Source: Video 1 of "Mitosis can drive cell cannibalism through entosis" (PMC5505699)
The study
The authors deplete Cdc42, a small GTPase that regulates epithelial cell organisation, by RNA interference in cultured human epithelial cells, and use long-term live imaging to study how individual cells behave and interact with their neighbours.

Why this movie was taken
It is one of several timelapse recordings following individual cells in Cdc42-depleted 16HBE human bronchial epithelial cells that are growing attached to a glass-bottomed dish, not in suspension. It is a single panel of widefield DIC (transmitted light, greyscale); no fluorescent marker is shown, so no colour reports a molecule. The labels 1 (white) and 2 (yellow) in the first frame mark the two cells to follow. Images were taken every 8 min with a 20x objective, at 37°C and 5% CO2. The printed clock is in hr:min and runs from 00:00 to 07:04. No scale bar is visible in the frames supplied, and the caption gives no scale.

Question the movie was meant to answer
How do the two numbered cells change in shape, position and relation to each other and to their neighbours over about 7 h?

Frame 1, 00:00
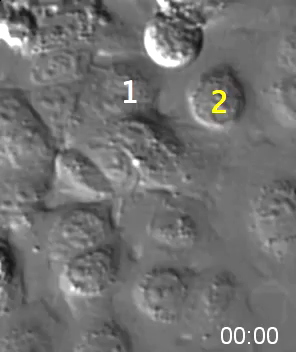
These are human bronchial epithelial cells, which normally form a cohesive sheet: integrin adhesions hold each cell to the substrate, E-cadherin junctions couple it to its neighbours, and cortical actomyosin sets its tension and shape. In other epithelia, Cdc42 helps orient polarity, build junctions and position the spindle, and its loss can alter cortical tension and adhesion, especially when cells round up to divide. Here Cdc42 has been depleted, and the experiment asks whether attached cells still keep their places beside one another or begin to interact abnormally.

At the start the population is mechanically uneven. Cell 1 is spread so thin that its edges barely register in DIC, which reports gradients in optical thickness, so it is probably well adhered. Cell 2, close by, has a compact, raised body with a steep edge, suggesting weaker spreading or higher cortical tension; early mitotic rounding is possible, but no chromosomes can be resolved to confirm it. A nearly spherical cell just above both has rounded much further, and could be mitotic, detaching or dying. Below cell 1, neighbours crowd together with thick, ridged borders and apparent overlap, whereas other cells have broad, flat margins around granular centres. Neither numbered cell is visibly enclosing the other.

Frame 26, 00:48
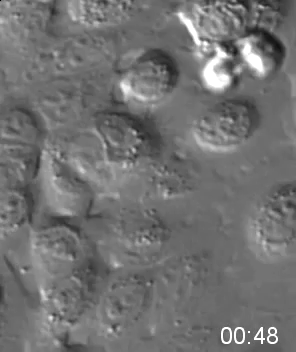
The nearly spherical cell above the pair was most likely in mitosis: it stays round until 00:32, then two smaller, steep-edged bodies occupy its place at 00:40, as expected if anaphase and cytokinesis fell within one 8 min interval. Dying or simply detaching now looks less likely, and the products remain raised rather than respreading by 00:48.

Cell 1 meanwhile changes from a thin, spread cell to a compact, raised one. Its body thickens gradually to 00:32, then rises faster, giving it a steep edge by 00:48. It is probably weakening its substrate adhesion while cortical actomyosin contracts; entry into mitosis would look similar, and DIC cannot separate the two.

Cell 2 stays moderately raised, turning oval and shifting slightly away from the dividing cell. It has not rounded further, which weakens the earlier suggestion of mitotic rounding. A gap still separates it from cell 1, so neither encloses the other.

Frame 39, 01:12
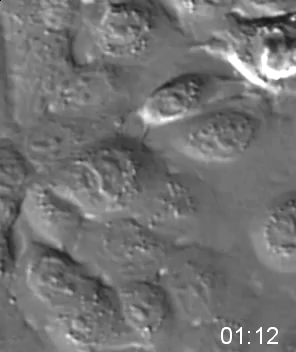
Cell 1 is switching from a rounded to a polarised, spindle-like form. It is still round at 00:56, then by 01:12 has a narrow, steep rear and a thin leading side facing the space between cell 2 and the recently divided cells. Actin assembly probably drives spreading at the front while myosin contracts the rear. This elongation shows that the earlier rounding was not yet division, but with no chromosomes resolved it does not exclude approaching mitosis.

Cell 2 is relaxing onto the substrate: its steep rim softens and a broad, thin margin surrounds the granular centre, consistent with renewed adhesion. As the two bodies draw close, their margins seem to meet, although DIC cannot show whether a cadherin junction has formed or whether the cells overlap. Neither encloses the other.

A thin sheet appears above cell 2 from 00:56 and fills the gap. It could be cell 1's lamella or one from the divided cells, which are themselves losing their rounded shape and merging optically with their neighbours.

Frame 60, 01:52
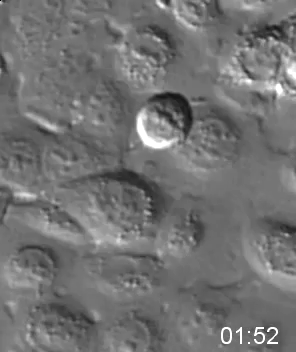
Cell 1 has entered mitosis, so its spindle shape was a passing phase before division. Its leading side withdraws and its body shortens to an oval by 01:28. It then rounds quickly, becoming nearly spherical by 01:44. In other animal cells, focal adhesions disassemble at mitotic entry (PMC9106588), while a contractile actomyosin cortex and internal pressure drive the rounding (PMC4696517). A thin process left on the former leading side looks like a retraction fibre, which would keep the cell tethered to the dish.

The nuclear outline seen at 01:28 is lost in a granular interior at 01:36. From 01:44 a dark oblique bar crosses the cell and persists at 01:52, probably chromosomes aligned as a metaphase plate. One end of the bar points toward cell 2, so the spindle probably lies roughly parallel to their contact.

Cell 2 stays spread and flat, and the rounded cell now abuts or slightly overlaps its margin. Neither encloses the other.

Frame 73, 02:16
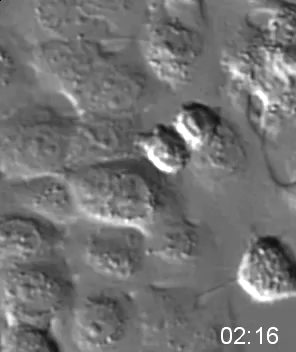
Cell 1 completes chromosome segregation and cleaves into two daughters. Its plate-like chromosome bar persists to 02:08, then two steep-edged bodies replace the single sphere by 02:16. Anaphase and furrowing therefore fell within one 8 min interval, so the spindle checkpoint was presumably satisfied and the actomyosin ring could contract despite Cdc42 depletion. The daughters separate across the former plate, with a deep cleft between them, confirming the spindle axis inferred earlier. Both are in view side by side, so the division was at least largely in the plane of the dish. DIC cannot show whether abscission is complete. The ragged outer pole of the daughter farther from cell 2 may be blebbing or a residual tether.

Cell 2 remains low and spread, now a narrower oval. The nearer daughter abuts or partly overlies its margin, but neither is enclosed.

A large neighbour below the pair also contracts into a raised, angular body with thin trailing fibres, suggesting retraction or early mitotic rounding.

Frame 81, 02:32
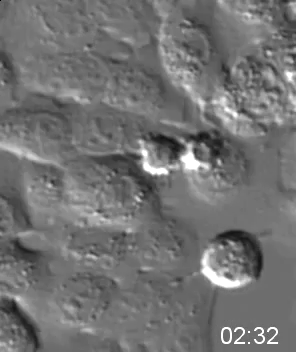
Cell 1's daughters are leaving mitosis without yet flattening, and the one nearer cell 2 is moving further onto it. A narrow gap separates the sisters at 02:24. By 02:32 their axis has turned, and the nearer daughter covers more of cell 2's margin, its outline merging with cell 2's granular body. Both daughters now have ragged, lobed edges, suggesting blebbing or early protrusions as the mitotic cortex relaxes. A steep ridge between them could be a residual midbody bridge or just the nearer daughter's edge.

Cell 2 stays low and spread, so the size of the overlap probably reflects unequal height and adhesion between the cells. DIC cannot distinguish a daughter resting on cell 2 from one sinking into it, so engulfment is possible but not shown.

The large neighbour below rounds into a near-perfect sphere still tethered by thin fibres, which favours mitotic rounding over simple retraction, although no chromosome plate is visible.

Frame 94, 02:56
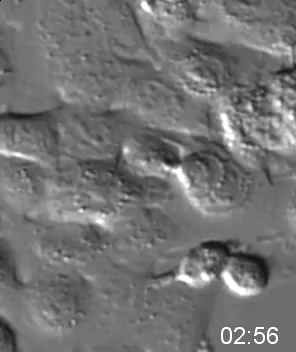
The daughter nearer cell 2 now appears to be sinking into it, the first good evidence here for a cell-in-cell structure. By 02:40 its lobed edges have gone and a single smooth border sweeps around both cells, while a small bright bead still links the sisters, probably the midbody. By 02:48 a rounded outline lies nested within cell 2, and by 02:56 cell 2 is a raised, tense oval as if stretched around its contents. In other epithelial cells, such entosis uses cadherin adhesion and Rho-driven actomyosin in the internalising cell (PMC10907354), so the stiff cortex left from mitosis may help here. A daughter flattened over cell 2, or cell 2's own nucleus, could mimic part of this, and closure is unproven.

Its sister stays outside and respreads into a low, angular cell, still touching at a narrow, steep junction. The same division has thus produced two different fates.

The spherical neighbour below cleaves by 02:40, confirming mitosis; its daughters remain round and paired, with a fibre still tethering one.

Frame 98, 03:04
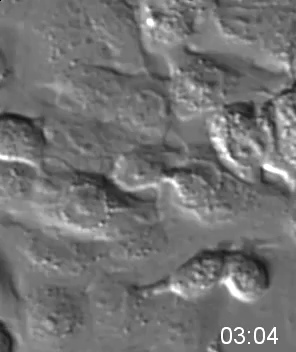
Cell 2 lowers its outer profile, but its apparent cell-in-cell arrangement persists. The tense oval flattens, as expected if cortical tension falls and the pair re-adheres, yet the curved inner border remains and caps the far side of a granular body, probably the nearer daughter. That body keeps a steep edge toward its sister, and low granular cytoplasm of cell 2 extends beyond the cap. Partial or tight enclosure therefore remains plausible; a daughter respreading over cell 2 as its mitotic cortex relaxes could look similar, and DIC shows no closed boundary.

The outer sister spreads into a low, lobed cell and still meets the nearer daughter at a narrow point.

The pair below also begins leaving mitosis: the tethered daughter elongates along its fibre, probably using retained adhesion to guide respreading, while its sister stays rounder. Above and beside cell 2, crowded neighbours pull into separate, raised bodies with gaps between them, suggesting contraction and weakened cohesion.

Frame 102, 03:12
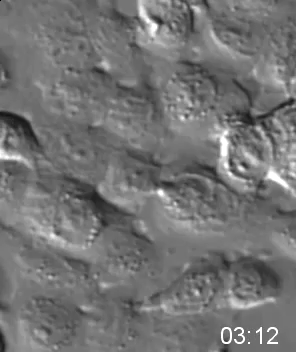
The daughters of cell 1 are still re-adhering after mitosis, at different rates. The outer sister flattens further: the steep border it had at 03:04 softens into a thin, broad margin, probably as integrin adhesions reform and cortical tension falls. It still meets the nearer daughter at a narrow point, now marked by a compact, refractile spot, which fits a midbody remnant or a small persistent junction.

The nearer daughter stays with cell 2 in one granular oval. The curved margin capping its far side persists and is clearer, so it is probably a real cell border. Partial enclosure therefore remains plausible, but overlap or a nuclear outline could look the same, and no closed boundary surrounds the daughter.

The pair below spreads in parallel, the tethered daughter widening into a wedge along its fibre and its sister lowering more slowly, so Cdc42-depleted cells here can respread after division. The neighbour beside cell 2 instead becomes rounder and steeper-edged, suggesting contraction or early mitotic rounding.

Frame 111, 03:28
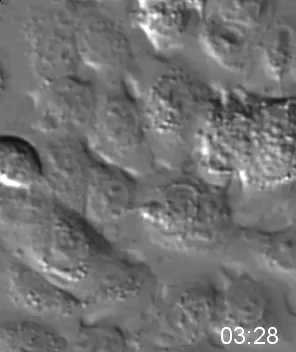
The daughters from both divisions are settling back into interphase shape. Cell 1's outer daughter is now a low, polygonal cell with a rounded nucleus and dark, nucleolus-like spots, so its nuclear envelope has probably re-formed. A thin process still links it to the nearer daughter. The pair below flattens most between 03:12 and 03:20, losing its steep edges and meeting along a straight border, which suggests renewed integrin adhesion and perhaps a new sister junction.

The nearer daughter and cell 2 remain one granular body, now lower and broader. Concentric curved outlines around a rounded centre become distinct, as a nucleus inside a tightly enclosed cell would give. A single spread cell's nucleus with folds or an overlapping margin above it could look the same. The low profile does not settle the matter, because a thin host can spread around its contents. Entosis stays unproven.

The neighbour beside cell 2 merges into a coarse, raised granular mass instead of staying round, weakening my suggestion of mitotic entry. A cell beyond the outer daughter, already raised when this interval began, rounds further into a steep dome, possibly mitotic.

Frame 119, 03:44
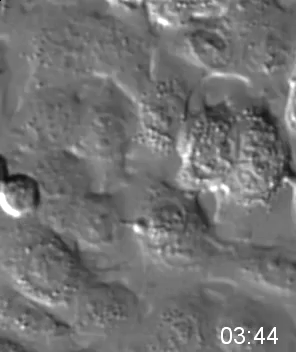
The domed cell beyond cell 1's outer daughter probably completes mitosis: it is one steep dome at 03:36, and by 03:44 a smaller rounded body meets another steep edge at a sharp cleft. Most of the second body lies outside the view, but two daughters fit best, with anaphase and furrowing again within about 8 min, so cytokinesis appears brisk in this Cdc42-depleted population.

Cell 1's outer daughter flattens until its borders almost vanish, probably through continued integrin-based spreading. The compact refractile spot and thin process between the sisters persist almost 90 min after cleavage, favouring a midbody remnant or lingering bridge, though a small adhesion is possible.

The nearer daughter and cell 2 still cannot be separated. A curved outer border stays faintly visible around a rounded, spotted centre, as expected for a tightly enclosed daughter but also for one nucleus with a fold over it, so the evidence neither gains nor loses ground.

The raised granular mass beside them separates into two lobes and pulls in its margins, leaving thin sheets and gaps around it. Cortical contraction with weakened adhesion probably drives this.

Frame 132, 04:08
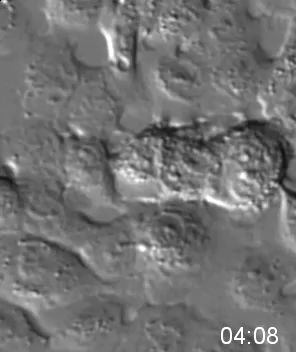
The granular neighbours beside cell 2 are drawing together, which corrects my earlier picture of general loss of cohesion: they may hold the dish weakly but evidently still hold one another. A smaller granular cell closes its gap with the two-lobed mass by 04:00. By 04:08 the three form a raised row with nearly continuous steep borders, probably through cadherin junctions coupled to contractile actomyosin. The far lobe rounds most and shows a curved internal outline, which could be a nucleus, a fold or an overlapped cell; no enclosure is shown.

The cell that divided beyond cell 1's outer daughter passes largely out of view with its visible edge still raised, so respreading of its daughters cannot be judged.

Cell 2 and the nearer daughter remain one low granular body. The outlines around its centre blur at 04:00 and are clear again by 04:08, so their visibility from one interval to the next is weak evidence either way; a tightly enclosed cell, a single nucleus or overlapping margins still fit. The refractile spot persists nearly two hours after cleavage, while the outer daughter stays flat.

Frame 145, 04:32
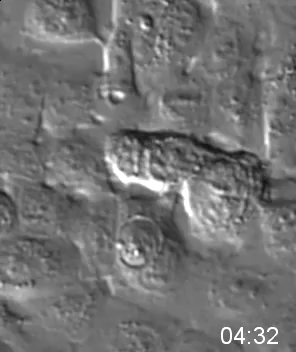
The case for a cell-in-cell structure strengthens in cell 2. The vague concentric outlines persist to 04:24, then sharpen by 04:32 into one nearly complete circle enclosing a granular body, with cell 2's cytoplasm extending beyond it. The circle's edge relief runs opposite to that of the raised neighbours, suggesting a lower-index, probably fluid-filled space. That would fit a vacuole around the nearer daughter, though a vacuole inside a single cell or a focal shift onto a nucleus could look similar. The refractile spot stays on the circle's rim, where the outer sister was linked, so any enclosure may be incomplete there.

The granular row remains joined along a smoother, steep outer border, probably contractile actomyosin. Its far cell stops rounding: a thin lamella appears toward cell 2's side by 04:24, and the granular body follows by 04:32, indicating protrusion and renewed substrate adhesion.

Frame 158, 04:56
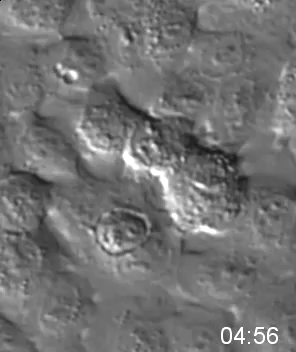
The internalisation of cell 1's nearer daughter by cell 2 now looks close to complete. A dark crescent opens between the circular border and the granular body by 04:40 and deepens by 04:48. By 04:56 the border is an almost continuous ring with a distinct rounded body inside and cell 2's thin cytoplasm around it. A lumen separating two cells fits this better than one cell's nucleus, so an entotic vacuole is now the likeliest reading, though a fluid vacuole within a single cell is not excluded. The ring keeps roughly its size, so there is no sign yet of digestion or escape. A thin process still reaches its rim on the outer sister's side, perhaps the old intercellular bridge.

The raised row stays joined but redistributes its shape. Its far cell stops spreading and regains a steep, rounded border by 04:56, so the re-adhesion I described was transient. The cell at the opposite end softens and extends a broad lamella, probably actin-driven, while clefts deepen between the row's cells.

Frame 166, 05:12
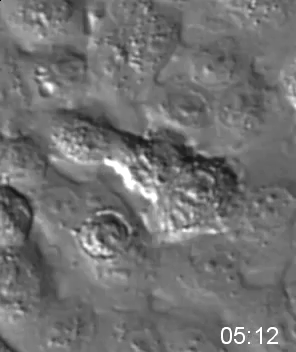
Cell 2 keeps its apparent captive: the ring holds its size but becomes rounder, while the dark crescent between its rim and the enclosed body stays open. The body's shading matches that of raised cells and the rim's runs opposite, as expected for a rounded cell in a fluid space, so an entotic vacuole remains the best reading. The opposite side of the ring looks broken and granular by 05:12; close contact, incomplete closure or focus could each explain this. A small refractile spot with a thin process still sits on the rim facing the outer sister, as if part of the old intercellular bridge remained. The body shows curved internal contours but no clear shrinkage, so there is no sign yet of death or digestion.

The granular row is spreading again, and the clefts I described at 04:56 narrow. Thin lobes advance toward cell 2 by 05:04 and become broader sheets by 05:12, probably actin-driven lamellae, as the far cell's steep border softens. The captive and its host show no clear movement relative to the surrounding sheet, so nothing suggests escape.

Beside the outer sister, another neighbour rounds into a steep dome, possibly entering mitosis.

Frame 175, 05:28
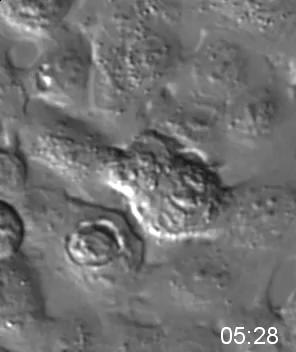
Cell 2 seems to be thickening around its captive, and this makes the host easier to recognise. A steep, angular margin appears outside the ring on the side facing the granular row by 05:28, its relief matching that of raised cells, while the ring's rim still has the opposite relief. Two nested boundaries of opposite slope fit an enclosed cell in a fluid-filled vacuole within a larger host. The margin probably rises as cell 2's cortex contracts, although withdrawal of an overlapping lamella could also expose it. The ring elongates at constant area, and its granular gap of 05:12 now looks nearly closed. The refractile spot on the outer sister's side is still visible at 05:20 but not at 05:28, so the old link between the sisters may have been cut or drawn inside. The captive shows no clear shrinkage.

The row's advance toward cell 2 was brief: its sheet is still extended at 05:20, then retracts to a smooth, steep border by 05:28 as the far cells compact, probably through actomyosin contraction. The cell at the opposite end flattens instead. The domed neighbour stays round and undivided, compatible with mitosis.

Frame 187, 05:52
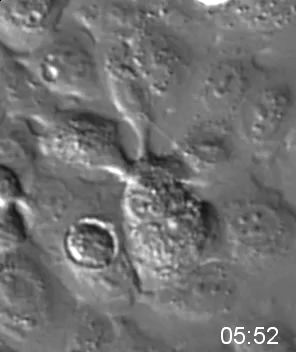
The enclosed daughter of cell 1 is probably rounding up inside cell 2's vacuole after a brief shape disturbance. The ring becomes polygonal and beaded by 05:36 and crumpled by 05:44, then springs to a smooth, near-circular outline by 05:52. Captive blebbing or uneven contact with the vacuole wall could cause the crumpling; restored cortical tension or fluid pressure would then round it. By 05:52 a thin, low-index space follows almost the whole rim, so the captive is now separated from cell 2 on nearly every side, which strengthens the case for a fluid-filled vacuole around a distinct body. The captive's internal contours fade, which could be early degeneration, but the ring keeps its size and nothing shows death. Cell 2's steep angular margin has mostly softened, so the host thickening I described at 05:28 was transient.

The granular row respreads: its far cells lose their steep border by 05:44 and broaden along cell 2's edge, while the opposite cell compacts and stays joined by a narrow, steep contact, probably a tensed junction. A curved outline in the far group could be a nucleus or an overlapped cell.

The domed neighbour cleaves between 05:36 and 05:44, confirming mitosis.

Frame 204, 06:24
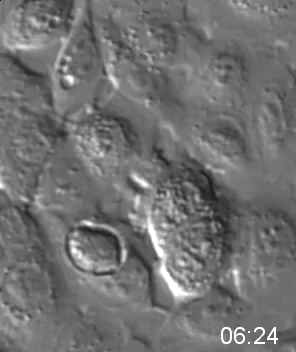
Cell 2 keeps its presumed captive, and its vacuole now enlarges as well as deforming. The ring stretches to an oval about 1.4 times longer than wide by 06:00 and is angular by 06:08, then fills out into a blunt-sided oval whose area at 06:24 is about a quarter greater than at 05:52. Fluid entering the vacuole would explain growth of the whole outline, while host cortical forces or movement of the captive could reshape it; a focus change could add to the apparent size. The low-index space still follows nearly the whole rim. The captive's contents look smoother, which is compatible with early degeneration, but it neither collapses nor escapes. A granular patch beside the ring may be cell 2's own nucleus, which would support two cells over one vacuolated cell.

The far cells of the row contract again, with a steep border facing cell 2 from 06:00. Cell 2's own margin becomes steep opposite them by 06:08, and a gap opens between the two. Their tense contact with the opposite cell gives way to a thin sheet by 06:08. That cell then flattens apart from the group by 06:24, so the row's cohesion is not permanent.

The recently cleaved neighbour's daughters lower and respread, mostly by 06:08.

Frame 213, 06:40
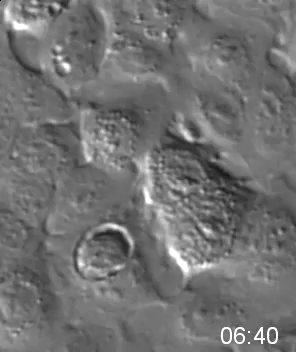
Cell 2 still holds its presumed captive, and the compartment's fluid space shifts to one side. The ring is roundest at 06:32, then elongates slightly toward the granular row by 06:40 without further net growth. At 06:32 the low-index space still surrounds most of the captive; by 06:40 the dark crescent facing the row is wider and the granular body lies against the opposite wall. Simple repositioning of the captive would redistribute the space in this way, although slight shrinkage of the captive could contribute. The body's granular texture is again distinct, so the smoothing I noted at 06:24 was weak evidence of degeneration.

The row's contracted cells keep a steep edge. A smooth strip lies between them and cell 2 by 06:32 and is lobe-shaped by 06:40; its border falls away from cell 2's side, which fits an opening gap bounded by cell 2's margin better than a raised lamella from the row, though a very thin sheet is possible. A round, bleb-like bulge at the row's base appears and is gone within the same interval, consistent with brief cortical detachment and recovery. The opposite cell regains a narrow, steep contact with them, so its separation was temporary. The tapered neighbour beyond it broadens, probably through renewed actin-driven spreading.

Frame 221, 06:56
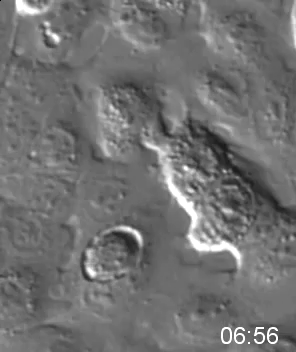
Cell 2 retains its presumed captive, and the vacuole changes little: the slight elongation toward the granular row continues, with the long side about 1.3 times the short side by 06:56 and the area unchanged. The wide dark crescent facing the row persists and the granular body still lies against the opposite wall. That supports a deformable, fluid-filled vacuole, probably shaped by host cortical forces. The rim fades on its lower side nearest the row by 06:56, but nothing passes through, so close contact or focus is likelier than an opening. Neither collapse nor escape is visible more than four hours after cell 1 divided.

The smooth, lobe-shaped strip beside the row is no longer distinct by 06:48, leaving the row's contracted cells with one continuous steep border, probably under actomyosin tension. That border then buckles into a wavy edge as the cells narrow and the gap to cell 2 widens. They stay linked to the opposite cell by a thin contact. A curved outline sharpens inside them by 06:56, probably a nucleus, though an overlapped or enclosed cell remains possible.

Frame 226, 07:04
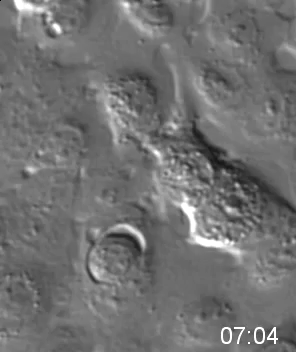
Cell 2 ends the movie still holding its presumed captive, and the vacuole rounds up from a slanted oval toward a circle. Its area is now about a third greater than at 05:52, so it has probably gained fluid, although focus may affect the measured edge. Its crescent-shaped space is sharper and the granular body lies against the opposite wall, as expected if fluid pressure rounds the vacuole when host cortical forces ease. The rim away from the crescent blends into granular cytoplasm, so tight contact there or incomplete closure remains possible. Neither death nor escape is visible. Overall, one daughter of cell 1 probably entered cell 2 after an attached division while its sister respread outside, but DIC alone cannot prove full enclosure.

The row relaxes unevenly: the part nearest the opposite cell loses its steep border and spreads a thin, ragged lamella toward cell 2, probably by actin assembly, while the far part stays contracted. The opposite cell broadens its contact with the row. The curved outline I noted at 06:56 is lost and another appears nearer that contact, so these are weak evidence of enclosure.

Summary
Attached epithelial cells balance integrin adhesion to the dish, cadherin adhesion to neighbours and cortical actomyosin tension. Mitosis shifts that balance by making cells round and stiff, and here it preceded an apparent cell-in-cell event. Cell 1 began thinly spread, thickened by 00:48, elongated by 01:12, then rounded for mitosis by 01:44 beside flat cell 2. A probable metaphase plate lasted until 02:08, and two daughters appeared by 02:16. By 02:32 the nearer daughter overlapped cell 2, and by 02:48 a rounded outline lay nested in it. A faint curved border then persisted, with varying clarity, until a ring sharpened at 04:32. A crescent-shaped space opened from 04:40, a distinct rounded body lay inside by 04:56, and by 05:52 a thin space followed nearly the whole rim. The compartment crumpled, stretched and rounded, and its area grew by about a third between 05:52 and 07:04, without visible death or release. The outer sister respread by 03:28. Other neighbours also divided and several respread, so Cdc42 depletion did not block cytokinesis or re-adhesion here.

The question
The movie answers this partly. Cell 1's changes are clear: spread, raised, spindle-shaped, round (01:44), then divided (02:16). Cell 2 changes from compact to flat and stays beside the dividing cell. One daughter moves onto cell 2 (02:32) while its sister respreads outside (03:28). The late frames (04:56, 05:52, 07:04) favour that daughter lying in a vacuole within cell 2, an entosis-like outcome during attached growth. Entry probably began at 02:40–02:48, with the two cells in tight contact until a fluid space opened. A DNA-stained MCF7 recording from the same study supports this reading: a daughter with its own nucleus sits tightly inside a neighbour for about an hour and a half before a similar ring opens. In the present movie closure is not proven, and DIC cannot wholly rule out a vacuolated single cell. Other work links Cdc42 loss to excess mitotic RhoA activity and mitotic entosis (PMC10907354), but without a control this movie cannot attribute the event to Cdc42 loss.

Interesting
1. Sister cells had different fates: one apparently entered cell 2, the other respread. Contact with a flat neighbour during mitotic exit, or unequal cortical tension, might decide this. The difference is fairly clear, but its cause is a guess. Sisters could be followed with labelled myosin, E-cadherin and membranes in control and depleted cells, with or without ROCK inhibition.

2. A refractile spot persisted between the sisters from 03:12 to 05:20, later at the ring's rim, and was no longer seen at 05:28, about three hours after cleavage. It could be a midbody remnant or a bridge delaying closure. Confidence is low to moderate; labelled tubulin and CEP55, plus bridge-cutting by laser, would test it.

3. The presumed vacuole crumpled at 05:44, rounded by 05:52, was most elongated at 06:00–06:16, enlarged by 06:24 and gathered its fluid into a crescent from 06:40. Host contraction, captive movement or fluid transport could drive this. The shape and size changes are clear, though focus may exaggerate them; the mechanism is unknown. Two-colour 3D imaging with a fluid dye, LC3 and LAMP1 could separate the causes and reveal the captive's fate.

